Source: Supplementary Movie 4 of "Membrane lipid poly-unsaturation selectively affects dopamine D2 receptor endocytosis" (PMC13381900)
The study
The authors enrich the membranes of cultured cells with polyunsaturated fatty acids and test how this affects trafficking of the dopamine D2 receptor (D2R) after agonist stimulation.

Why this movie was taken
It is an example of the pulsed-pH assay. A live HEK-293 cell expressing SEP-D2R, βarrestin2-mCherry and the kinase GRK2 is imaged by TIRF microscopy, which shows only the membrane near the coverslip and its close vicinity (about 100 nm). SEP is a pH-sensitive GFP, bright at pH 7.4 and dark at pH 5.5. The bath alternates between these pH values every 2 s, so at pH 5.5 surface receptors go dark and receptors shielded from the acid stay visible. Left: SEP-D2R at pH 7.4; middle: SEP-D2R at pH 5.5; right: βarrestin2-mCherry at pH 5.5. By the methods, the agonist quinpirole (10 µM) is added at 120 s, kept for 600 s, then washed out for 180 s; about 4 s per frame (inferred). The cell's fatty acid treatment and the scale bar length are not stated.

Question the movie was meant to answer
Do the signals in the three panels change before, during and after quinpirole, and if so where and when?

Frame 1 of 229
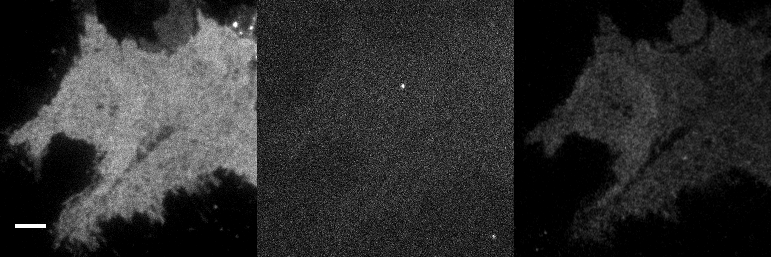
The dopamine D2 receptor sits unstimulated at the cell surface, where it is ready to bind agonist. SEP-D2R at pH 7.4 fills the adherent membrane almost evenly, out to its ragged, spiky edges, with no obvious clustering across most of the footprint. Acid darkens nearly all of this signal, so the SEP tag on these receptors faces the bath. Only two small puncta clearly persist at pH 5.5; one lies within the footprint and could be a receptor-containing vesicle formed by constitutive endocytosis, but a single frame cannot exclude acid-resistant fluorescent material.

βarrestin2-mCherry is dim and diffuse, as expected for a mostly cytosolic protein sampled in the thin layer above the coverslip. A rounded patch at the upper edge, possibly a neighbouring cell, carries about half the receptor signal of the main cell but nearly as much arrestin.

From other work, agonist-bound D2R activates Gi/o proteins, and GRK2 strongly enhances βarrestin2 recruitment and receptor internalisation, although phosphorylation of D2R itself is not required for this (PMC10605370). Arrestin can then bring receptors to clathrin-coated pits, where dynamin cuts vesicles free. The assay separates these steps: arrestin recruitment and receptor clustering should appear as puncta, whereas acid-resistant SEP puncta should appear once vesicles seal off from the bath. Quinpirole is due at 120 s, so this is the resting baseline.

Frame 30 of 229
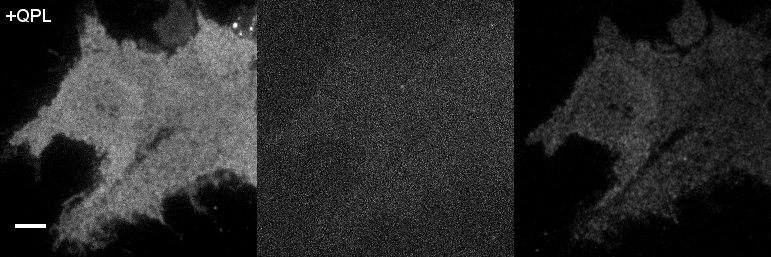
The unstimulated system stays at rest up to this frame, where quinpirole is just being introduced, so there has been almost no time for a response. D2R remains spread through the adherent membrane without new clusters. SEP-D2R at pH 7.4 dims by about a tenth, and the rounded neighbouring patch dims by the same fraction, while no acid-resistant puncta accumulate. A shared cause such as photobleaching is therefore more likely than receptor uptake. Along one free edge the membrane becomes lobed and patchily dim, probably ordinary margin remodelling or partial lifting from the coverslip.

The acid-resistant punctum within the footprint stays in place for about two minutes and fades steadily. That argues against a freely moving vesicle and fits bleaching fluorescent material, although a tethered compartment that slowly acidifies is possible. The other punctum, outside the footprint, dims within a few frames but lingers faintly at the same place, so it is probably material stuck to the coverslip.

New acid-resistant spots that last at least two frames arise only about once a minute in the whole footprint. βarrestin2 remains diffuse, with the same faint isolated spot. Without agonist, arrestin recruitment and detectable vesicle formation are therefore minimal, a clean baseline for later changes.

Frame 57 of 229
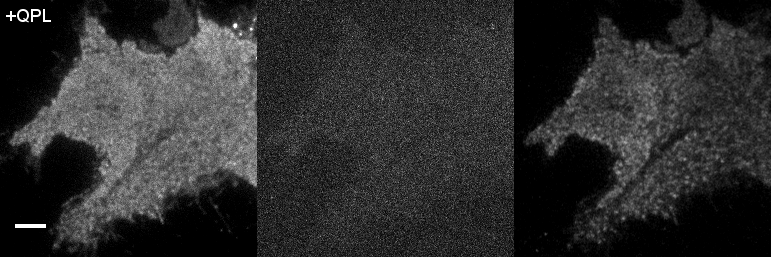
The cell is now recruiting βarrestin2 to agonist-activated D2R and gathering the receptors themselves. Arrestin stays near baseline for roughly 85 s after quinpirole is introduced, then rises steeply: within about 20 s its mean signal in the membrane layer goes up by half, and βarrestin2-mCherry breaks into many puncta across the adherent membrane. SEP-D2R becomes granular almost in step, within a frame or so, and the receptor pattern increasingly matches the arrestin pattern. Receptor brightness does not rise with arrestin, so arrestin is probably arriving from the cytosol rather than the membrane simply moving closer to the coverslip.

Much of the lag is probably drug arrival: in the paper's carrier-control recording of D2R, arrestin rises in the first frame labelled with quinpirole. GRK2 action and arrestin binding must fit within the remainder.

The puncta are probably receptor–arrestin complexes gathering at clathrin-coated pits, although clathrin is unlabelled. Acid-resistant SEP spots stay as rare as before agonist, so these receptors remain open to the bath: clustering precedes detectable vesicle scission. The old acid-resistant punctum has all but faded by the time arrestin rises, so it is unrelated.

The lobed free margin retracts before recruitment, leaving thin fibres, consistent with ordinary edge remodelling.

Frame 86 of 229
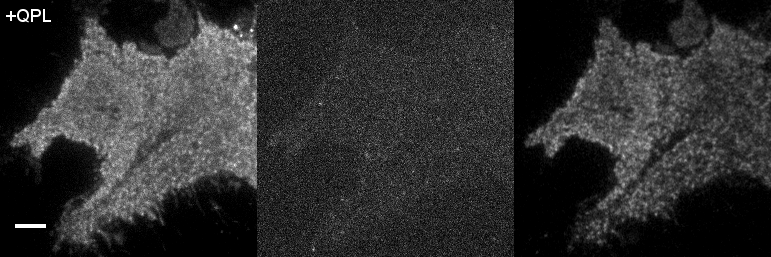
The cell completes the joint build-up of arrestin and receptor clusters, and endocytic vesicles begin to seal off. βarrestin2 puncta and SEP-D2R clusters sharpen together over the first 40–60 s of this interval and then hold, so recruitment looks close to a plateau by about 2.5 min after quinpirole onset. The clusters are widespread and strongest in the lower part of the footprint, and the two patterns now coincide closely. Receptors are probably being held with arrestin in clathrin-coated pits.

From about 130 s after agonist onset, small acid-resistant SEP spots appear, some 35–45 s after arrestin began to rise. They climb from fewer than one per frame to roughly ten by the end of the interval, and are about twice as dense below the cleft as above it. Most last only two or three frames, about 8–12 s, which fits newly cut vesicles that soon acidify or leave the TIRF layer. At any moment they are still far fewer than the clusters, so most clustered receptors remain open to the bath.

A narrow cleft widens early in both D2R and arrestin signals, then partly narrows, suggesting local membrane lifting or separation rather than receptor loss.

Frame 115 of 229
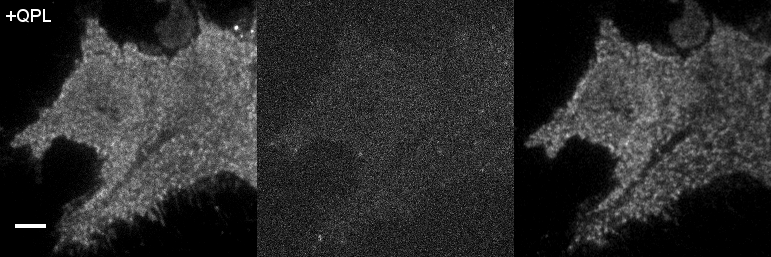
Arrestin recruitment is steady while vesicle formation increases, roughly 3.5 to 5.5 min after quinpirole onset. βarrestin2 stays densely punctate across the adherent membrane with little further rise, so agonist-occupied D2R is probably still recruiting arrestin about as fast as it leaves. SEP-D2R stays clustered at the same sites, most clearly in the lower footprint.

About 30 new acid-resistant SEP spots per minute now arise, far above the resting rate of about one per minute, with roughly ten visible in any frame. They arise at spots already rich in receptor and arrestin, and the local arrestin signal falls by about a quarter within the next few frames. That fits vesicles pinching off from receptor–arrestin clusters and then losing arrestin or leaving the TIRF layer. The spots themselves mostly fade in 8–12 s, so no large pool of unacidified vesicles builds up near the membrane. Some signal at the left projection is less certain, because incompletely quenched surface receptor outlines the cell there.

The surface receptor signal dims by about a tenth, but the rounded neighbouring patch, where arrestin stays smooth, dims by at least as much. The decline therefore does not show net uptake.

The cleft persists in both D2R and arrestin, again pointing to local membrane geometry.

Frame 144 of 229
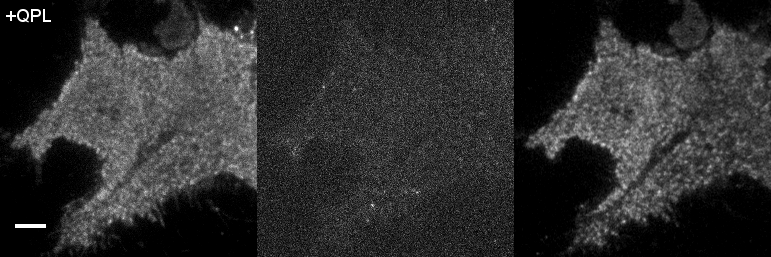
The system holds a sustained response in which vesicles form steadily, about 5.5 to 7.5 min after quinpirole onset. βarrestin2 remains densely punctate across the adherent membrane, with at most a slight gain. Many individual spots change between sampled moments while the overall pattern holds, which fits ongoing exchange of arrestin at receptor clusters. D2R also stays clustered, again best seen in the lower footprint.

New acid-resistant SEP spots now arise at nearly 40 per minute, with about eleven visible per frame. They occur across the footprint but are about twice as dense between the cleft and the lower free margin, including a small scattered group at the end of this interval. Receptor and arrestin clusters stand out most there, and arrestin again falls at the sites where spots appear, so these clusters are probably pinching off as sealed vesicles. Because the number visible at once changes little, vesicles must be acidifying or leaving the TIRF layer about as fast as they form. Spots along the left edge and projection are less certain, because incompletely quenched surface receptor faintly outlines the cell there.

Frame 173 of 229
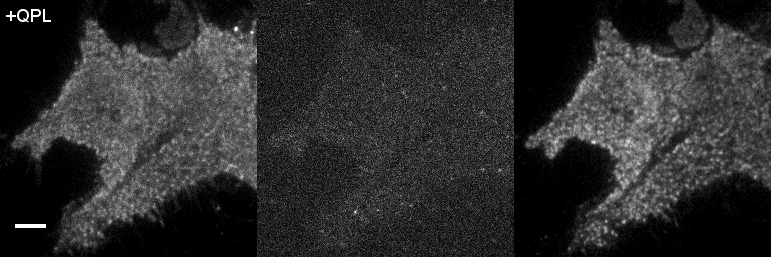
The receptor–arrestin system holds its sustained response to about 9.5 min after quinpirole onset, shortly before the scheduled washout. βarrestin2 remains densely punctate, with individual spots shifting. Its signal climbs by about a tenth, but the smooth neighbouring patch brightens by the same fraction, so this need not be further recruitment to clusters. A large pool of agonist-occupied D2R therefore probably remains at the surface, with arrestin binding and release still roughly balanced. SEP-D2R stays clustered while its overall surface signal holds nearly level.

Vesicles continue to form at close to 40 detectable acid-resistant SEP spots per minute, with about twelve visible in an average frame. They remain denser below the cleft, but the left edge, central and upper cell body also contribute, so likely scission is scattered across the arrestin-rich membrane. Most spots last 8–16 s and a few longer, and the faintest could be noise. A near-constant number despite continuous production again points to rapid acidification or departure from the TIRF layer.

The agonist thus drives sustained endocytosis throughout this period, with no sign yet that the cell runs out of receptors ready to be taken up.

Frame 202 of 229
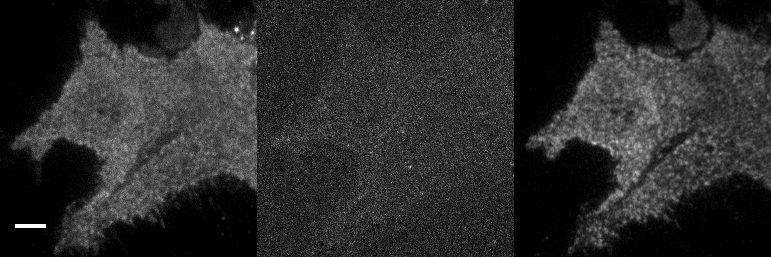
The receptor–arrestin response is starting to reverse as quinpirole washes out; the agonist label disappears at about 12 min on the inferred clock. βarrestin2 puncta soften within the first 30 s or so and keep losing contrast through the roughly 80 s of washout seen so far, probably because D2R loses agonist and arrestin dissociates. The reversal is incomplete: arrestin remains above its diffuse baseline, with puncta persisting most clearly below the cleft. Residual drug could sustain this binding.

D2R clusters also begin to fade, leaving SEP-D2R smoother at pH 7.4, although a clear part of the clustering remains. Vesicle formation falls but does not stop: visible acid-resistant spots drop from about fifteen to about ten per frame within the first 20 s or so, and new ones still arise at about 25 per minute. Clusters that were already loaded are probably still pinching off. There is no burst as clusters fade, so many receptors are probably spreading back across the surface rather than being internalised together.

Cell edges and the cleft remain well defined, so defocus is unlikely to explain the loss of puncta entirely.

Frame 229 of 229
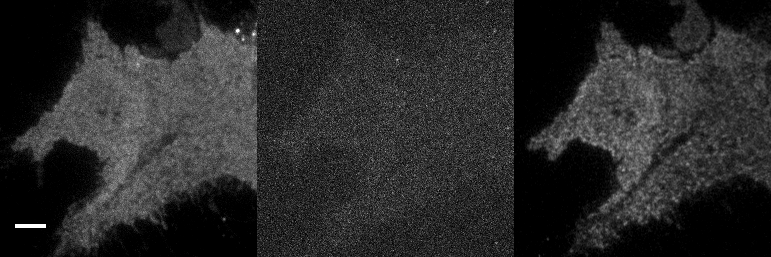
The receptor–arrestin response keeps unwinding through the last 1.8 min or so of washout. βarrestin2 puncta dim and blur progressively, without an abrupt step, which suggests arrestin leaves as individual receptors lose quinpirole. Reversal remains incomplete: puncta are about halfway back to their resting contrast, and arrestin is still well above its original diffuse level, so some receptors may still hold agonist or some arrestin may linger at the membrane. Bleaching could add to the dimming, but not readily to the loss of punctate contrast.

D2R clusters fade further, with about 70% of the agonist-induced clustering gone, including in the lower footprint, while the surface signal holds steady. Declustered receptors have therefore probably spread back through the plasma membrane, although recycling could contribute. The remaining receptor pattern still matches arrestin better than before agonist.

Vesicle formation winds down with a delay. New acid-resistant SEP spots still arise at about 20 per minute until roughly 2 min into washout, then fall to about 6 per minute in the last minute. The final one, in the upper cell body, appears where a receptor cluster had brightened a few frames earlier, supporting a real vesicle. Arrestin recruitment, clustering and vesicle formation are thus all largely but not fully reversible on agonist removal.

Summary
D2R signals at the cell surface. Agonist-bound receptors, helped by GRK2, recruit cytosolic βarrestin2 and gather where endocytic vesicles form. At rest (0–120 s), SEP-D2R is spread smoothly, acid darkens nearly all of it, βarrestin2 is dim and diffuse, and new acid-resistant spots are rare. After quinpirole, arrestin stays near baseline for about 85 s, then rises steeply; arrestin puncta and receptor clusters build up almost in step and approach a plateau by about 270 s, probably at clathrin-coated pits, although clathrin is unlabelled. From about 250 s, acid-resistant spots appear in growing numbers, reaching nearly 40 new ones per minute. They arise at receptor–arrestin clusters, local arrestin then falls, and most spots fade within 8–16 s, as expected for vesicles that seal off and then acidify or leave the TIRF layer. This continues until washout (about 725 s). During washout arrestin puncta fade slowly and incompletely, receptor clusters mostly disperse, and new spots fall to about 6 per minute by the last minute.

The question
Yes, all three signals respond to quinpirole. βarrestin2 is diffuse at frame 1, starts to rise at frame 52, is punctate across the adherent membrane by frame 57, sustained through frames 115 and 173, and about half reversed in punctate contrast by frame 229. SEP-D2R at pH 7.4 clusters with it, most visibly in the lower footprint, and loses about 70% of that clustering by frame 229. At pH 5.5, spots visible in the footprint go from fewer than one per frame before agonist to about ten by frames 87–115 and about fifteen just before washout, then to about four at the end. They occur across the footprint but are about twice as dense below the cleft during most of the agonist period. Two bright puncta at frame 1 are fixed in place and unrelated to agonist. Gradual dimming of surface receptor does not show uptake, because the rounded neighbouring patch dims at least as much. These spot numbers are minimum estimates, since the faintest vesicles are missed, and one cell cannot show what fatty acid treatment does.

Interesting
First, the three responses reverse at different paces. By the last frames about half of arrestin's punctate contrast remains but only about 30% of receptor clustering, and vesicles keep forming at a substantial rate for nearly 2 min of washout. Slow drug loss, already loaded pits, or arrestin lingering at the membrane could explain this; the mismatch is fairly clear, its cause is not. Receptor phosphorylation is a weaker candidate, because D2R does not need it to recruit arrestin (PMC10605370). Longer washout, a D2R antagonist and clathrin labelling would test these.

Second, several hundred receptor and arrestin clusters coexist with only ten to fifteen acid-resistant spots, yet this is no sign that endocytosis is rare: with each spot lasting seconds, about 300 detectable vesicles form during the agonist period. Whether every cluster eventually yields a vesicle is unknown. Tracking single clusters, blocking dynamin and briefly neutralising vesicles with ammonium chloride would show it.

Third, the rounded patch at the upper edge, possibly a neighbouring cell, has nearly as much arrestin as the main cell at rest but about half the receptor. Its arrestin brightens only by about a third and stays smooth while the main cell nearly doubles and becomes punctate. Recruitment may depend on receptor or GRK2 abundance, though stray light from the main cell or poor adhesion could contribute. Confidence is low; comparing cells across measured expression levels would test it.

